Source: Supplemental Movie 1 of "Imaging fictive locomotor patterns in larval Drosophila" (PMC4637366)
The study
The authors dissect the central nervous system (CNS) out of third-instar Drosophila larvae, so that it has no sensory feedback, and image motor neuron activity across thoracic and abdominal segments, with nerve recordings, surgical ablations and films of intact larvae for comparison.

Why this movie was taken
It is part of the basic description of activity in the isolated CNS, without electrical or drug stimulation. OK371-GAL4 drives the calcium sensor GCaMP3 in all glutamatergic neurons, including all motor neurons; fluorescence rises with calcium. Wide-field epifluorescence, dorsal side up, captured at 5 or 10 Hz. Left panel, "Raw": raw fluorescence in false colour. Right panel, "DF": change in fluorescence (exact calculation not stated). The colour bar runs from dark (low) to white (high). The printed clock runs from 00:00 to 02:02, presumably min:s. The white scale bar has no printed length (100 µm in the matching figure). Orientation is not labelled; the tapered lower end is probably posterior.

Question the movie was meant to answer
Does the isolated CNS show calcium activity by itself, and if so, where and how is it organised in space and time?

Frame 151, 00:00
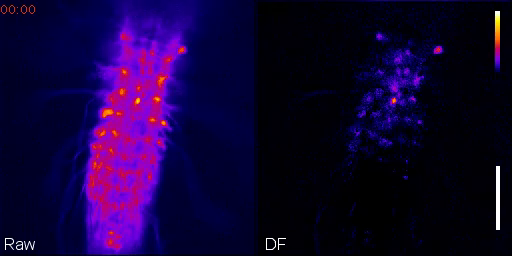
The tissue is the isolated ventral nerve cord, in which each thoracic and abdominal segment carries a left and right set of motor neurons whose axons leave through segmental nerves to the body-wall muscles. In the intact larva, interneuron circuits recruit these sets segment by segment, and other work links forward crawling to waves running from tail to head and backward crawling to the reverse. Here the cut nerves bring no sensory feedback, so any organised rhythm must come from the cord itself. When motor neurons depolarise, calcium enters and GCaMP3 brightens, following bursts rather than single spikes. Glutamatergic interneurons carry the sensor too, so not every signal is motor.

At this moment calcium is modestly raised in the anterior and middle cord, if the tapered end is posterior: the DF panel shows scattered cell bodies and diffuse, probably neuropil, signal there, while the posterior segments are almost silent. Those segments do contain sensor, since the raw panel shows repeated rows of cells and a bright terminal cluster with little DF signal; raw brightness thus partly reflects expression and resting calcium. One frame cannot tell whether the anterior activity is rising, fading or part of a travelling wave.

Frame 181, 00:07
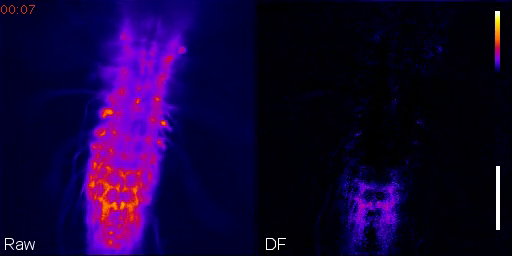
The posterior abdominal segments now fire a bout of their own as the anterior activity dies away, so the earlier signal was the fading end of an event. By 00:01 calcium rises in paired bands along the two sides of the posterior neuropil, probably motor neuron dendrites and glutamatergic interneuron processes. Left and right rise together, suggesting a shared premotor drive. Over the next two to four seconds the signal strengthens and recruits about one or two segments further forward, and bridges across the midline brighten, probably commissural neurites.

Calcium stays high until about 00:05 and has dropped by 00:07, with the middle and anterior segments still not recruited. The activity therefore began posteriorly and spread forward, but stopped short of a full wave. It may be a failed forward wave or a separate posterior burst. The overlap with the anterior decline could reflect inhibition between regions or mere coincidence; one switch cannot tell. With no sensory feedback, the cord itself generates this regional, bilateral pattern.

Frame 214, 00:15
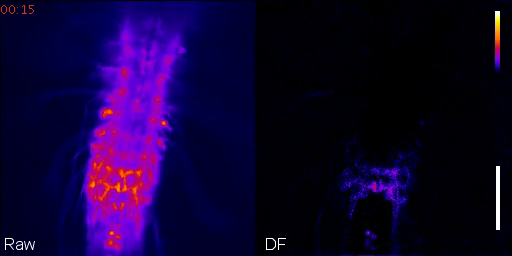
The posterior burst does not simply die; it now begins to move forward. Calcium in the posterior neuropil falls by about half by 00:10 but stays above its resting level, and a small midline cluster of cell bodies at the terminal end brightens sharply. The hindmost neuropil then keeps falling, while the next segment forward rises again and nearly regains its earlier level by 00:14. The midline bridges that are active now lie about one segment anterior to those at 00:07, so activity is being handed on rather than started afresh at the tail.

This leading recruitment and trailing silence resembles the start of a forward wave, but the front barely advances from 00:12 to 00:15, and the anterior cord stays quiet. The terminal cells peak as the neuropil around them fades, so they more probably mark the release of the posterior burst than its onset. Thin lines trailing back along both sides are probably motor axons heading for their nerves. Both sides take part, but one looks stronger, so left-right drive is shared yet not perfectly balanced. A posterior burst that stalls before it propagates fits other isolated cords, where some such bursts never become waves (PMC9018013).

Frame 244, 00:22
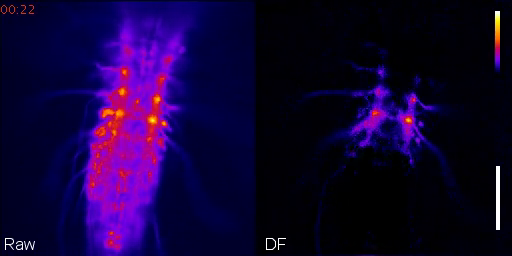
The released posterior burst now becomes a forward wave: motor pools are recruited pair by pair toward the head and those behind fall silent. After advancing little until 00:17, the active zone moves about three segments anteriorly by 00:22, reaching middle segments that were not engaged before. The stall was therefore a pause, not a failure. Several neighbouring segments are active together, probably real overlap lengthened by slow GCaMP3 decay.

Motor output follows the same order: nerves from posterior segments brighten around 00:20 and then fade as more anterior nerves brighten. The trailing lines run into these nerves, strengthening their identity as motor axons. Left and right advance together to within about 0.3 seconds, so the earlier imbalance was one of strength, not timing.

Probably each segment's premotor circuit excites the next one forward while delayed inhibition ends its own burst. The cord thus supplies this sequence without sensory timing. The whole run takes about 10 seconds, whereas forward waves in intact young larvae last about 1.4 seconds (PMC3616270).

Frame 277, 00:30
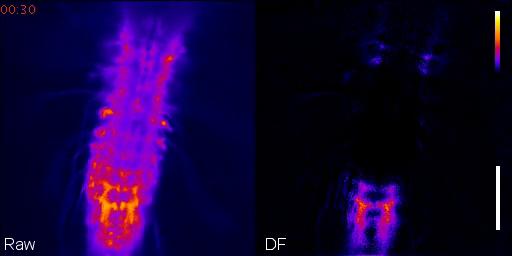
The forward wave completes its run, and within about a second the posterior cord starts a new bout. Between 00:22 and 00:25 paired motor pools fire in sequence up to the most anterior segments in view, probably thoracic, with their nerves brightening alongside. The wave covers these last segments faster than its stalled start, so initiation, not propagation, seems to be the slow step.

By 00:26 the anterior signal has collapsed and both posterior neuropil bands are rising together. They strengthen and recruit about one segment further forward by 00:28, with commissural bridges brightening, then level off near 00:30. The terminal cells do not lead, which fits a role at release rather than onset.

Anterior decline has now twice coincided with posterior onset, making coincidence less likely. Probably the active wave suppresses the posterior generator, which restarts on release, though recovery from its own refractoriness would fit too. Brief paired anterior pulses return at 00:27, stronger on one side, and at 00:30, so the two ends are not strictly exclusive.

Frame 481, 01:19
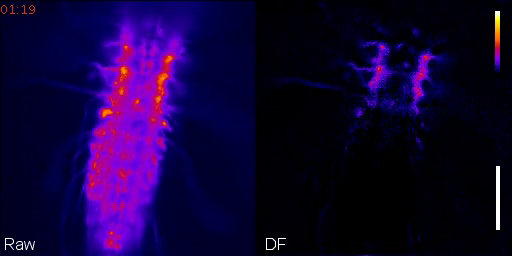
The cord is now running as a stable oscillator that repeats the same forward wave with little variation. Anterior, probably thoracic, motor pools are active again at 01:19, after matching phases near 00:25 and 00:52, giving a period of about 27 seconds. Calcium levels and recruited segments look similar between waves, so the rhythm shows no obvious rundown.

Each cycle has a long posterior hold of about 10 seconds at half height, here from about 00:56 to 01:06, and then a release. By 01:07 the hindmost neuropil is falling silent while the terminal midline cells brighten and the active zone moves forward, so these cells again mark release. The posteriormost segments also fire together between forward waves in other isolated cords, and in crawling larvae their longitudinal muscles contract in that phase (PMC10409504).

During each hold the most anterior motor pools are not silent: they give a train of weak, brief pulses every two to three seconds, usually on both sides and occasionally stronger on one. A faster anterior rhythm may therefore run on top of the slow one.

The release probably reflects delayed inhibition, or fatigue, ending the posterior burst as excitation reaches the next segments. The same side of a middle segment is brighter in successive waves, suggesting a fixed difference in sensor level, focus or drive.

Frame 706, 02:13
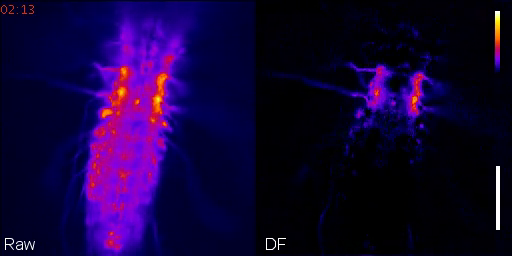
The cord keeps the same forward wave at an almost unchanged period of 27 to 28 seconds: anterior motor pools peak again at 01:47, and at 02:13 the next wave is slightly earlier in that phase, which accounts for its brighter raw signal. More than two minutes without sensory input brings no clear rundown or reversal.

The front speeds up gradually rather than simply switching from hold to run. It barely moves from 01:54 until about 02:01, takes two to three seconds over each of the next two segments, then passes one segment about every 1.5 seconds in mid-cord and every 1.2 seconds by 02:13. Anterior circuits are probably more excitable, or inhibited more weakly ahead of the wave.

The anterior-to-posterior handover recurs between 01:47 and 01:50, and weak anterior pulses reappear during the hold, as near 00:27 to 00:30. They may therefore belong to the rhythm; in intact larvae, head extension and tail contraction occur together as a stride begins (PMC10409504).

Midline bridges fade in the most anterior segments, perhaps because commissural neurites there are sparser or out of focus.

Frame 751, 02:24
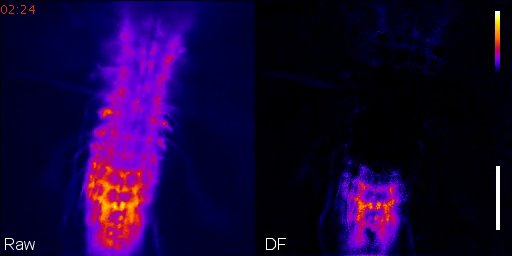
The cord finishes one forward wave and begins the next on schedule: posterior motor pools restart at about 02:17, against 00:26 four cycles earlier, so the period still averages almost 28 seconds. The wave weakens as it reaches the most anterior segments at 02:15, while the posterior cord is silent. Two seconds later both posterior bands appear as the last anterior signal fades, so restart follows the decline of the anterior burst. This fits release from suppression, though slow sensor decay may exaggerate the overlap.

Left and right bands rise within about 0.1 seconds of each other. The midline bridge between them follows about one second later and is clearly active by 02:20; by 02:24 the next bridge forward has brightened. The two sides are thus already synchronised before these glutamatergic commissures show much calcium, so unlabelled commissural neurons probably help couple them, unless thin neurites simply reach detection later. The terminal midline cells again do not lead. Weak anterior pulses return at 02:17 and 02:20, supporting their place in the rhythm.

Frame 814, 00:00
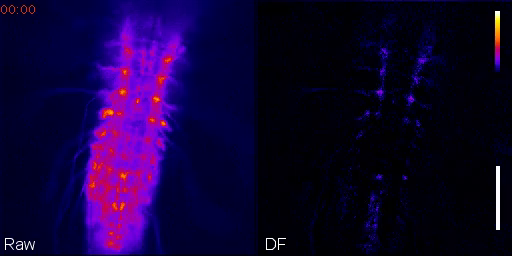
A second recording starts here, apparently of the same isolated cord since its cell bodies and nerve roots match, and the movie labels it "Anterior to posterior (backward)". The clock restarts, so the forward rhythm did not switch direction before our eyes, and the gap is unknown. If the label holds, one cord can produce both wave directions without sensory feedback or stimulation.

At this instant no wave is under way. The posterior bout is absent: its bright bands and midline bridges are gone, leaving a faint, mostly one-sided streak and a few cells. Paired cell bodies along the anterior and middle cord, probably motor neurons, show weak DF signal on both sides and stand out more in the raw panel than at 02:24, although display scaling may differ between recordings. This could be early recruitment of an anterior generator or the tail of an earlier event; one frame cannot show direction. A backward wave should next engage anterior neuropil, then more posterior segments.

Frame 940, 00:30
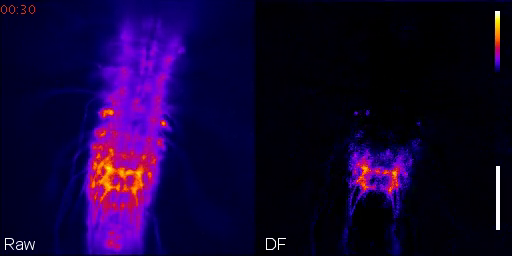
The cord now runs the opposite program: motor pools are recruited from head toward tail, in two successive backward waves. Many anterior cell bodies, including midline cells that may be interneurons, light up together by 00:02 and hold to about 00:07; the abdominal neuropil and its midline bridges follow at 00:10, and weaker paired terminal bands at 00:15. The weak anterior signal at 00:00 was therefore the lead-in to the first wave.

As the terminal segments fire at 00:15, lateral cells and anterior nerves on both sides also light weakly and stay faintly active past 00:20. Anterior neuropil and nerves then fire at 00:25, this time with almost no midline activity, and the abdominal zone again at 00:30. A wave can therefore start without the broad recruitment that preceded the first.

The spacing is about 19 seconds, shorter than the forward period, and the posterior end shows no strong hold. It now receives the wave rather than starting it, and its burst is weak, as the anterior burst was at the end of forward waves. Axons still run tailward from active pools, now ahead of the wave, so their course is anatomy. Probably shared circuits are started from opposite ends; elsewhere one premotor type serves only forward waves while an inhibitory type serves both directions (PMC4829418).

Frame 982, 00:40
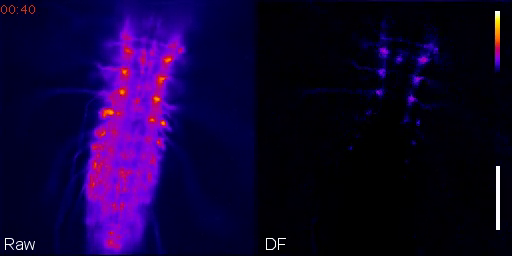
The cord completes its second backward wave and begins recruiting the next from the anterior end. The abdominal active zone moves tailward between 00:30 and 00:33 without a hold, trailed by midline cells that stay bright briefly. It weakens as it goes, leaving dim, uneven terminal bands at 00:35 and near-silence there by 00:36.

At 00:35, before the terminal signal is gone, a row of lateral cells along both edges of the cord lights faintly over many segments at once, with anterior nerves. The same pattern accompanied the terminal burst at 00:15, so it probably belongs to the end of a backward wave. The active nerves suggest that at least some are motor neurons. In crawling larvae, lateral transverse muscles contract together across segments between waves (PMC10409504); these could be such cells, but the movie does not identify them.

The signal then builds anteriorly, so by 00:40 several segments' cells are lit together, including a midline cell, while abdominal neuropil remains silent. This resembles 00:00, just before the first wave, but not the start of the second, whose midline cells stayed quiet. Initiation thus takes more than one form. The overlap mirrors the forward handover, perhaps reflecting coupling between the ends or release from suppression, although slow sensor decay could exaggerate it.

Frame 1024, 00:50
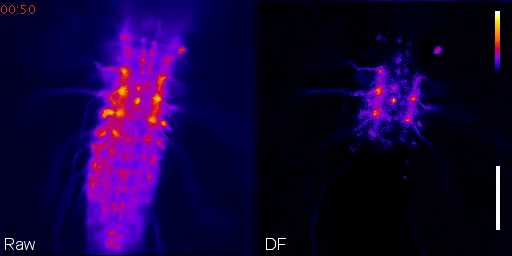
The cord starts its third backward wave in two stages: broad anterior recruitment, then a concentrated motor burst that begins moving tailward. The faint build-up ends in a sharp step between 00:41 and 00:43, when paired and midline cells across several anterior and middle segments brighten almost together. This state holds until about 00:46, with midline cells strengthening while the paired cells dim slightly and nerves stay weak.

By 00:49 the most anterior segments fade and paired neuropil bands rise in the next segments; by 00:50 their paired cells and nerves are bright too, while the abdominal cord remains silent. The stronger nerve signal suggests that main motor output comes in this second stage. The early midline activity may belong to interneurons that prime or select the wave, but its timing does not prove that.

This backward wave therefore has an anterior hold before release, as the first did from 00:02 to 00:07, whereas the second wave had none. Compared with the anterior neuropil and nerve burst at 00:25, this one comes about 25 rather than 20 seconds later, so the added hold may lengthen the cycle.

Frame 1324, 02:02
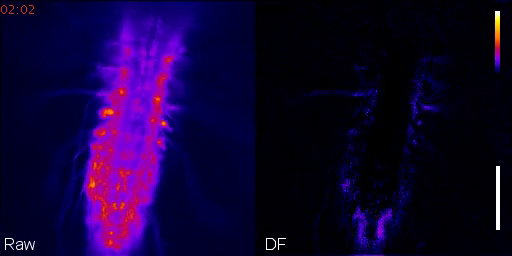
The cord keeps producing backward waves to the end of this two-minute recording, but not on a steady clock. The third wave passes the abdominal motor pools near 00:54 and fades at the tail by 01:01. The fourth is delayed: anterior pools give a faint burst near 01:10 to 01:12 that does not travel, then paired and midline cells across anterior and middle segments light together in two surges, about 01:14 to 01:20 and 01:22 to 01:27, while the abdominal cord stays silent. Only then does a narrow zone move tailward, firing abdominal pools at 01:32, more posterior ones at 01:36 and weak terminal bands at 01:39. The fifth wave follows at 01:55, 01:59 and 02:02.

Mid-abdominal bursts are thus about 38 and then 23 seconds apart, although the abdominal run is nearly identical each time. The anterior hold, not propagation, sets most of this variation. Before the last wave, anterior cells are only faint at 01:44 and 01:47; paired neuropil and nerves then fire by 01:51 with the midline cells almost silent. Broad recruitment is therefore not obligatory, which weakens the idea that those midline cells prime or select the wave.

Lateral cells and anterior nerves brighten weakly with the terminal burst at 01:00, 01:39 and 02:02. After 01:39 this signal dims before the main burst, so it probably reflects coupling between the ends. Another isolated-cord study also found thoracic sites active at both the start and end of backward waves (PMC4918770).

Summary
In the isolated larval cord, segmental motor circuits, reported here by GCaMP3 in glutamatergic neurons, generate two opposite wave programs without sensory feedback. In the first recording, the posterior abdominal neuropil switches on bilaterally and almost together across several segments, holds for about 10 seconds in later cycles, then releases a wave toward the head that takes 10 to 12 seconds. The first wave was atypical: a hold of only about 4 seconds, a dip to roughly half, then a slow release reaching the anterior segments at 00:25. Waves then repeated every 27-28 seconds until 02:24. In the second recording, labelled backward, anterior activity starts first and a narrow zone runs tailward in 6 to 8 seconds, engaging abdominal pools near 00:10, 00:29, 00:54, 01:32 and 01:55, so the intervals were irregular: about 19, 25, 38 and 23 seconds. Before three of these five waves, paired and midline cells of many anterior segments lit together first; before the fourth this lasted from 01:14 to 01:27 in two surges. Motor axons brighten as their segments fire. Probably shared segmental circuits excite the next segment while delayed inhibition ends each burst; the movie cannot show those connections.

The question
Yes. The isolated CNS is active by itself, and the movie answers this clearly for this apparently single preparation, given the stated absence of electrical or drug stimulation. Activity lies in paired neuropil bands, midline bridges, cell bodies and segmental nerves, with left and right synchronous to within about 0.3 seconds. Forward order is shown by middle segments at 00:22 and anterior segments at 02:13. In the second recording, abdominal activity at 00:30 and weak terminal bands at 02:02 mark successive stages of backward waves, and the sequence of segment peaks is reversed. Another study of isolated cords found similar durations, about 10 seconds forward and 5 backward (PMC4918770). Mechanism is answered only partly: unlabelled interneurons are invisible, slow sensor decay blurs overlap, and head-tail orientation is inferred from the taper and the movie's labels.

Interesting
Posterior segments stay active for about 10 seconds before forward release, but only 2 to 3 seconds as a backward wave passes. The forward starter may be a sustained multi-segment burst whose termination sets the cycle; posterior segments also fire together between forward waves elsewhere (PMC10409504). I am confident of the difference, not its cause. Silencing candidate inhibitory interneurons during the hold, with motor recording, would test it.

Anterior motor pools pulse weakly every two to three seconds during the forward posterior hold, mostly on both sides, and lateral cells and anterior nerves brighten with the terminal burst of every backward wave. The first may be a separate fast anterior rhythm; the second may be central head-tail coupling, as in intact crawling. Confidence is high that both recur, low on cause. Transecting the middle cord would test whether either needs the tail.

Backward timing varies more than forward timing because the anterior start varies. Broad recruitment with midline cells preceded the first, third and fourth waves but not the second and last, so it is not needed for a wave, and its length seems to set the delay. Confidence is moderate for the pattern and low for the cause with five waves; more preparations, plus activating or silencing those midline cells, would test their role.

